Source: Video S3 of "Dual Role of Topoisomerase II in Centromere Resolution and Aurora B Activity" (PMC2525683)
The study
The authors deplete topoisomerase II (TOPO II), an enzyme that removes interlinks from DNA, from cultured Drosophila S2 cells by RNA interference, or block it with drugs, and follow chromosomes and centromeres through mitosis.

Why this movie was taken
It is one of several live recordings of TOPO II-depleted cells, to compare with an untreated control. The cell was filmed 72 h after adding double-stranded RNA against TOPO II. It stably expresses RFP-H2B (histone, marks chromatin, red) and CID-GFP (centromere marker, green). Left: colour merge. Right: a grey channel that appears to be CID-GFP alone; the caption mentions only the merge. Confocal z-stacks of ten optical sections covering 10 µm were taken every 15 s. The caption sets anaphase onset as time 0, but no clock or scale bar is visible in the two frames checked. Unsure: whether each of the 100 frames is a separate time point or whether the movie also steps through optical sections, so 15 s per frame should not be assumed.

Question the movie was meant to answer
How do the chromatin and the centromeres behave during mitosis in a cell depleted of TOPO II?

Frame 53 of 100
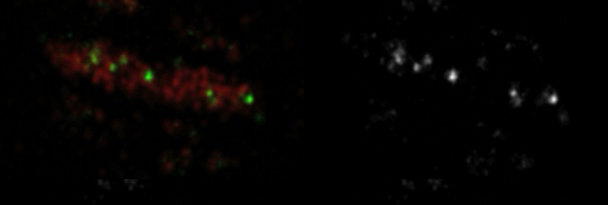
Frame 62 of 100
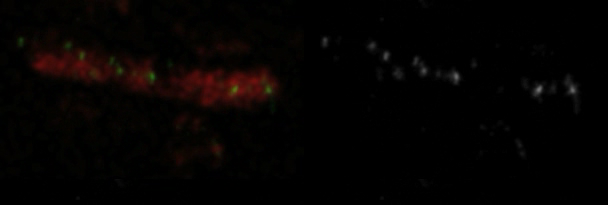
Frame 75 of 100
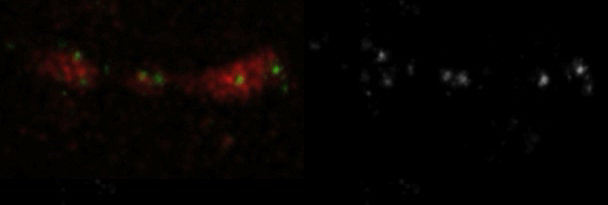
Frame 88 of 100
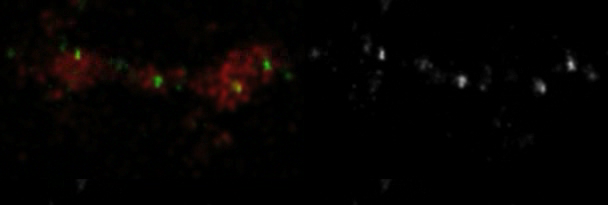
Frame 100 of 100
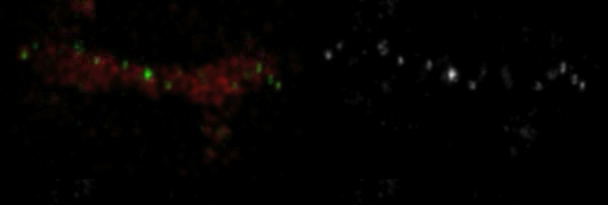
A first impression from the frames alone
An inner centromere moves back toward the mid-zone while its neighbour moves the other way, as the bridge thins between them. Frames: two CID signals close together at about frames 63-66 come apart as H2B fades there. The brighter one moves inward at a fairly steady pace until it joins the central centromere by about frames 83-85. The fainter one moves toward the farther mass. The overall CID span barely changes meanwhile. Established: centromeres in anaphase normally do not reverse over a long distance. Inference: stretched, still-linked chromatin stores tension and pulls the centromere back once resistance or poleward force falls locally. The retreat is gradual rather than a snap, so viscous drag or a still-attached, growing kinetochore fibre may set its speed. Opposite pulls on two sisters could produce the same split.

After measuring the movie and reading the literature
A bridged centromere slides back toward the middle
In one fly cell depleted of topoisomerase II, one centromere in a stretched chromatin bridge turned round late in division and slid back to the middle, fast at first and then slower, at about the time the chromatin beside it thinned to almost nothing; what pulled it is not known.

What pulled the centromere cannot be decided here: this movie has no microtubule label and no cutting experiment, and the claim rests on one event in one cell.

Without topoisomerase II, sister DNAs stay entangled and anaphase chromatin is drawn into a bridge with centromeres along it. The first reader saw an inner centromere reverse toward the middle while its neighbour went the other way. That is real. A kymograph shows a continuous path. The bright dot drifts slowly at x=112-122 until frame 68, then moves inward, 32 px in all, and joins the central centromere at frame 84. The neighbour moves about 11 px outward. Other bright centromeres shift by at most 9 px, and CID signal is roughly conserved through the split, so drift and focus are poor explanations. Two details change. The pace is decelerating, not steady. And the two dots were already resolved at frame 60, so they need not be sisters.

Tests of the elastic-recoil idea gave mixed results. For it: the retreat starts at frame 68.5 and the H2B gap beside it reaches its floor at 68.75; chromatin withdraws from both sides and the dot ends in denser chromatin; the path slows and stops at the central centromere. Against it: the intervals for retreat and gap overlap, so thinning is not shown to come first; an earlier, shallower gap on the other side of the central centromere caused no retreat there; and the middle piece does not clearly shorten. The dot also moves further than its chromatin edge. I put recoil at 45% and pull by a fibre from the far pole at 30%.

Repetition is not testable: 0 of 5 other movies show it, but four end too early and S10 has no bridge.

The paper shows this cell in Fig 2C only as a bridge. Its stills match frames 31, 38 and 100, skipping the event. The passages read do not mention it, and Fig S3 stops in early anaphase. The '14:15' label on frame 100 disagrees with 15 s per frame (about 18:00 expected), so rates carry about 25% uncertainty.

The nearest known work is PMC4718638: bridge kinetochores lie nearer the equator and, it infers, are pulled from daughter nuclei as spindles disassemble. Yeast recoil (PMC2938479) and crane-fly tethers (PMC8218814) are related. What is left as new is a single live track in this system. Tubulin imaging and laser cuts would decide the cause.

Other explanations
1. A kinetochore fibre from the far pole pulls the dot inward (merotelic, or two sisters pulled oppositely), about 30%. For: neighbouring dots part in opposite directions; attachments in these cells are often abnormal; the dot moves further than its chromatin edge. Against: it slows and stops at the near-stationary central centromere. Not excluded without tubulin.
2. Telophase compaction of lagging chromatin, without stored tension, about 12%. For: H2B at the dot rises. Against: rms width of the piece does not stay reduced.
3. A still-attached, lengthening k-fibre sets the movement, about 10%. For: bridge k-fibres can lengthen in human cells (PMC4718638). Untested here; compatible with recoil.
4. Tracking swap, focus change or projection overlap, about 3%. Against: continuous kymograph, conserved CID, static neighbours. The final merging may be overlap in projection.

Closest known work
Nearest: PMC4718638 (passages read). Bridge kinetochores in human and PtK1 cells lie nearer the equator, their k-fibres shorten little or lengthen, and the authors infer that after spindle disassembly bridge tension moves kinetochores away from daughter nuclei. Same: bridged kinetochores displaced inward. Left as new here: one live, tracked reversal with a decelerating path, in a TOPO II-depleted Drosophila cell.
- PMC2938479 (passages read): yeast chromosomes stretch and recoil, condensin-dependent; top2-4 shows back-and-forth motion of an arm locus. Differs: arm locus, early anaphase, yeast.
- PMC8218814 (passages read): crane-fly chromosomes move backward on elastic tethers after Calyculin A. Differs: telomere tethers, drug, meiosis.
- PMC4188515 (passages read): Drosophila anaphase chromatin stretching from ectopic cohesion; no return motion in the passages read.
- PMC2525683: source paper, not mentioned in the passages read.

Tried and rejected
- 'The gap opens before the centromere moves': rejected after a changepoint test; the two are simultaneous within error.
- 'The middle piece shortens': not supported; width is too scattered.
- 'Thinning alone triggers retreat': counter-case on the right side of the central centromere.
- Constant speed: rejected.
- Stage drift, focus entry, track swap: rejected or unlikely.
- Frame splices or repeats near frames 68-85: none seen in frame differences.
- Fainter signals by the gap also go inward later (about 103 to 138, frames 82-92), but the left mass moves inward as a block from frame 88, so not counted as a second case.
- Half-edge values before frame 65 are search limits and were not used.

